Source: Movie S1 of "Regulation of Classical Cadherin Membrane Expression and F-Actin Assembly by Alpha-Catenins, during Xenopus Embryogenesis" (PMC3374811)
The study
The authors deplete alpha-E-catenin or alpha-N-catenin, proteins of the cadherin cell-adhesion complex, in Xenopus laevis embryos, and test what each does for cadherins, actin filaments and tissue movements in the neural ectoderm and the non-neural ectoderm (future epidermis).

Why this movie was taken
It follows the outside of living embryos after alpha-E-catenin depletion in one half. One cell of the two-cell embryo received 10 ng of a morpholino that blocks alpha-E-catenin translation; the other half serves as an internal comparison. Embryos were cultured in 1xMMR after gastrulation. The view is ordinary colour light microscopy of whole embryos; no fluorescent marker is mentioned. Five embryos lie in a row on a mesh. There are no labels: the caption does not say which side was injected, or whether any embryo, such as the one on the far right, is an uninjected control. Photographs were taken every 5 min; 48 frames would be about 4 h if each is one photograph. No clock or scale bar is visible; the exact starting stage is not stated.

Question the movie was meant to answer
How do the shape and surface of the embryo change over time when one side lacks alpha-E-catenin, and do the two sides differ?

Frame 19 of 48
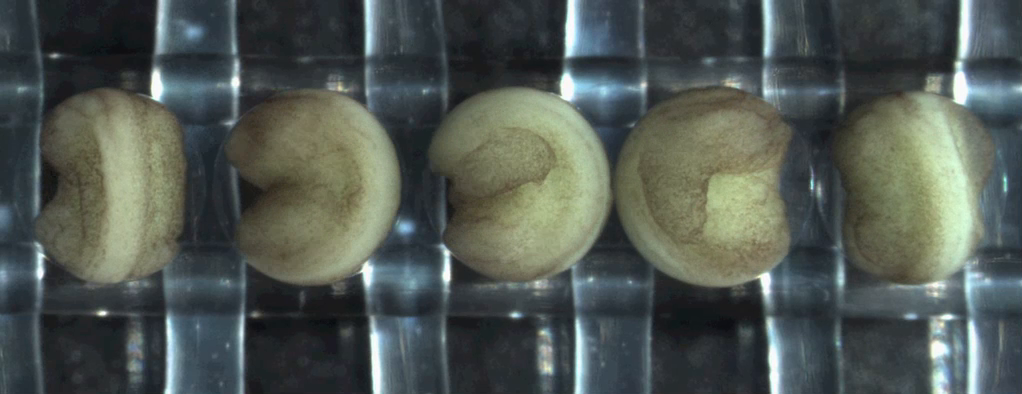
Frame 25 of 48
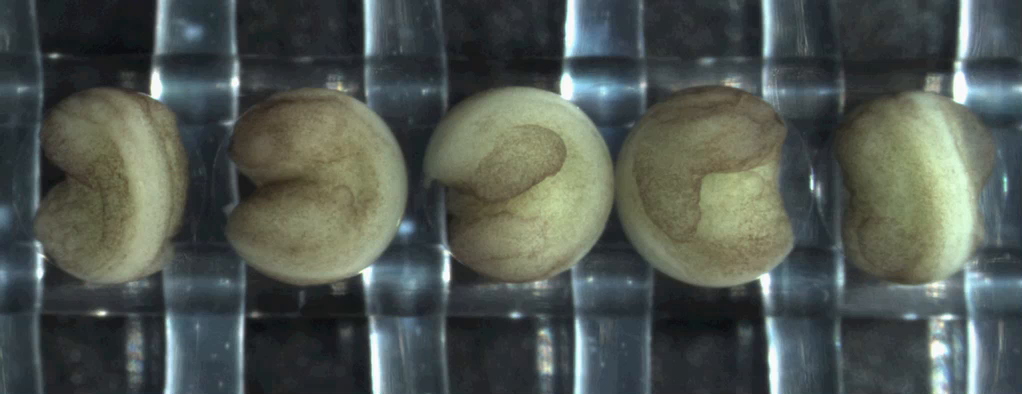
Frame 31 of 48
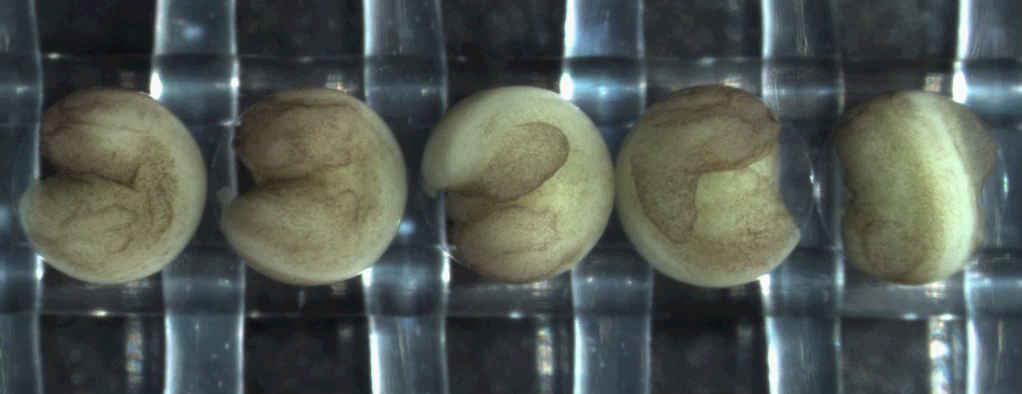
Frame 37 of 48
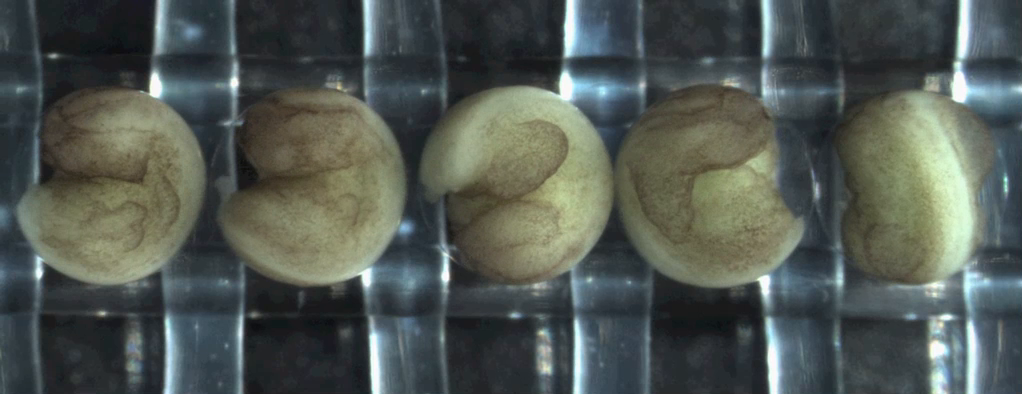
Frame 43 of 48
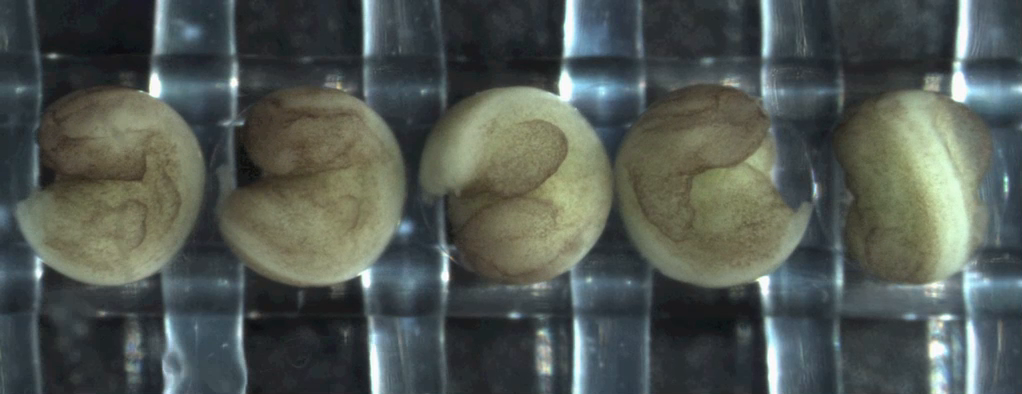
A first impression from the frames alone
Free edges smooth without closing in two embryos. Frames: the third's tongue changes from a ragged end to a smooth dark lobe by about frame 25. The fourth's patch has an almost right-angled corner through about frame 31, and this becomes rounded by about frames 35-39. Inference: both could be delayed build-up of line tension along an edge, with pigment gathering as apices shrink. Such tension would straighten or round an edge locally yet fail to pull it across the gap. Edge folding and the bending of the body are alternatives.

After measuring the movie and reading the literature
One dark skin lobe smooths; others do not
In a movie of frog embryos lacking an adhesion protein on one side, one of five measured dark skin borders clearly turns from ragged to smooth, while another gets rougher and a third stays ragged, so a general tightening along free edges is not supported and the cause of the single case is untested.

Five Xenopus embryos, each said to be depleted of alpha-E-catenin in one half, curl and turn over about four hours. The claim is that ragged borders of pigmented skin become smooth in two of them without closing a gap, as if tension built up along a free edge.

The counts speak against a general effect. Of five borders measured, one clearly smooths. The mechanism cannot be tested here: nothing in the movie reports myosin, actin, depth or the injected side.

The clear case is the tip of the third embryo's upper lobe. Its outline deviates from a smooth curve by 1.5-1.9 pixels at frames 13-16, 0.7 at 25 and 0.3 at the end. A small spur shrinks in place and is gone by about frame 27. Lower contrast does not bring raggedness back, and correcting for the embryo's turn on a sphere leaves the result unchanged. So the shape change is real, though it starts before frame 19.

The fourth embryo's corner mainly opens from about 86 to 108 degrees, with a small rise in radius while contrast fades. The edge beside it grows almost six times rougher. The third embryo's lower lobe stays ragged, and the first embryo's corner stays sharp, though slightly blunter by the end.

What moves the smooth edge? It travels with the tissue outside it, so it does not advance. Whether the pale side is a true gap cannot be seen. Inside the lobe, texture converges on the edge; whole-embryo rotation explains about -0.13 of the -0.48 apparent strain. The lobe darkens throughout, hardly more at its rim. This fits a bulging, converging lobe better than a cable confined to the margin. However, pale tissue nearby shows the same apparent strain, so bending or tilt of the body may account for much of it.

The source paper describes the movie as cyst formation and shows multilayered epidermis with less cortical F-actin after depletion. It does not mention border shape in the passages read. The nearest known work is frog embryo wound healing, where the edge forms an actomyosin cable and closes. Movie S2 has no comparable edge.

My judgement for this one border: bulging and convergence about 45%, margin tension about 25%, passive bending or folding about 25%. As a general account of the edges, the tension interpretation is not supported. Imaging myosin at such a spur, in three dimensions, would decide it.

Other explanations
1) Line tension along the margin (first reader). For: spur retracts locally; edge length falls from 116 to 100 px; smoothing survives sphere unwrapping; embryo 1's corner blunts slightly; Xenopus wound margins form a contractile actomyosin cable. Against: embryo 4's left edge roughens, embryo 3's lower lobe stays ragged, embryo 1's corner stays sharp, darkening is only slightly greater at the rim; depleted non-neural ectoderm has less F-actin (Fig. 8A-C), weak evidence because the depleted side is unknown. As a general property of edges: under 5%. In embryo 3's tip alone: about 25%.
2) Body bending, folding or local tilt without active edge or lobe contraction. For: neighbouring pale tissue shows equal apparent strain; embryo is turning (about 50° fitted, mostly before frame 30) and bending. Against: spur shrinks relative to its immediate surroundings; RMS falls 0.51 to 0.30 after most motion stops. About 25%. Whole-embryo foreshortening alone is rejected.
3) Contrast or tracing artefact. Under 5% for embryo 3's tip; a serious contributor for embryo 4's corner.

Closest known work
Nearest: PMC3820245 (opened, passages), Xenopus embryo wounds whose leading edge forms an actomyosin cable (active myosin from 2 min, peak 10 min) and then closes by filopodial zippering. Same: a contracting embryonic frog epithelial edge. Differs: acute wound, closes, myosin imaged. PMC3374811 (source, passages and Figs 5-8 opened): same embryos; cysts and F-actin loss, not margin shape. PMC12516192 (opened, passages): wound lysate or ATP drives tissue-wide contraction of Xenopus epithelia, lasting about 2 min. PMC3320641 (opened, passages): plakophilin-3 depletion makes Xenopus skin fragile; no edge dynamics in the passages read. PMC4309897 (abstract only): edge actomyosin tension closes non-adherent gaps. Left as new: only that one margin in one half-depleted embryo smooths over about an hour without advancing.

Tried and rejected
Contrast artefact for embryo 3's tip: rejected. Whole-embryo foreshortening (sphere unwrapping): rejected as cause of smoothing. Splicing or repeated frames: none found. Selective rim pigment gathering: only slightly above lobe-wide darkening. Edge advance over its neighbour: at most about 1.4 px. Smoothing as a general property: rejected, 1 of 5. Lobe-specific contraction: not established, because the pale patch shows equal strain. An automatic silhouette threshold failed horizontally; the sphere used in a check takes its vertical extent from that call and its horizontal centre by eye.

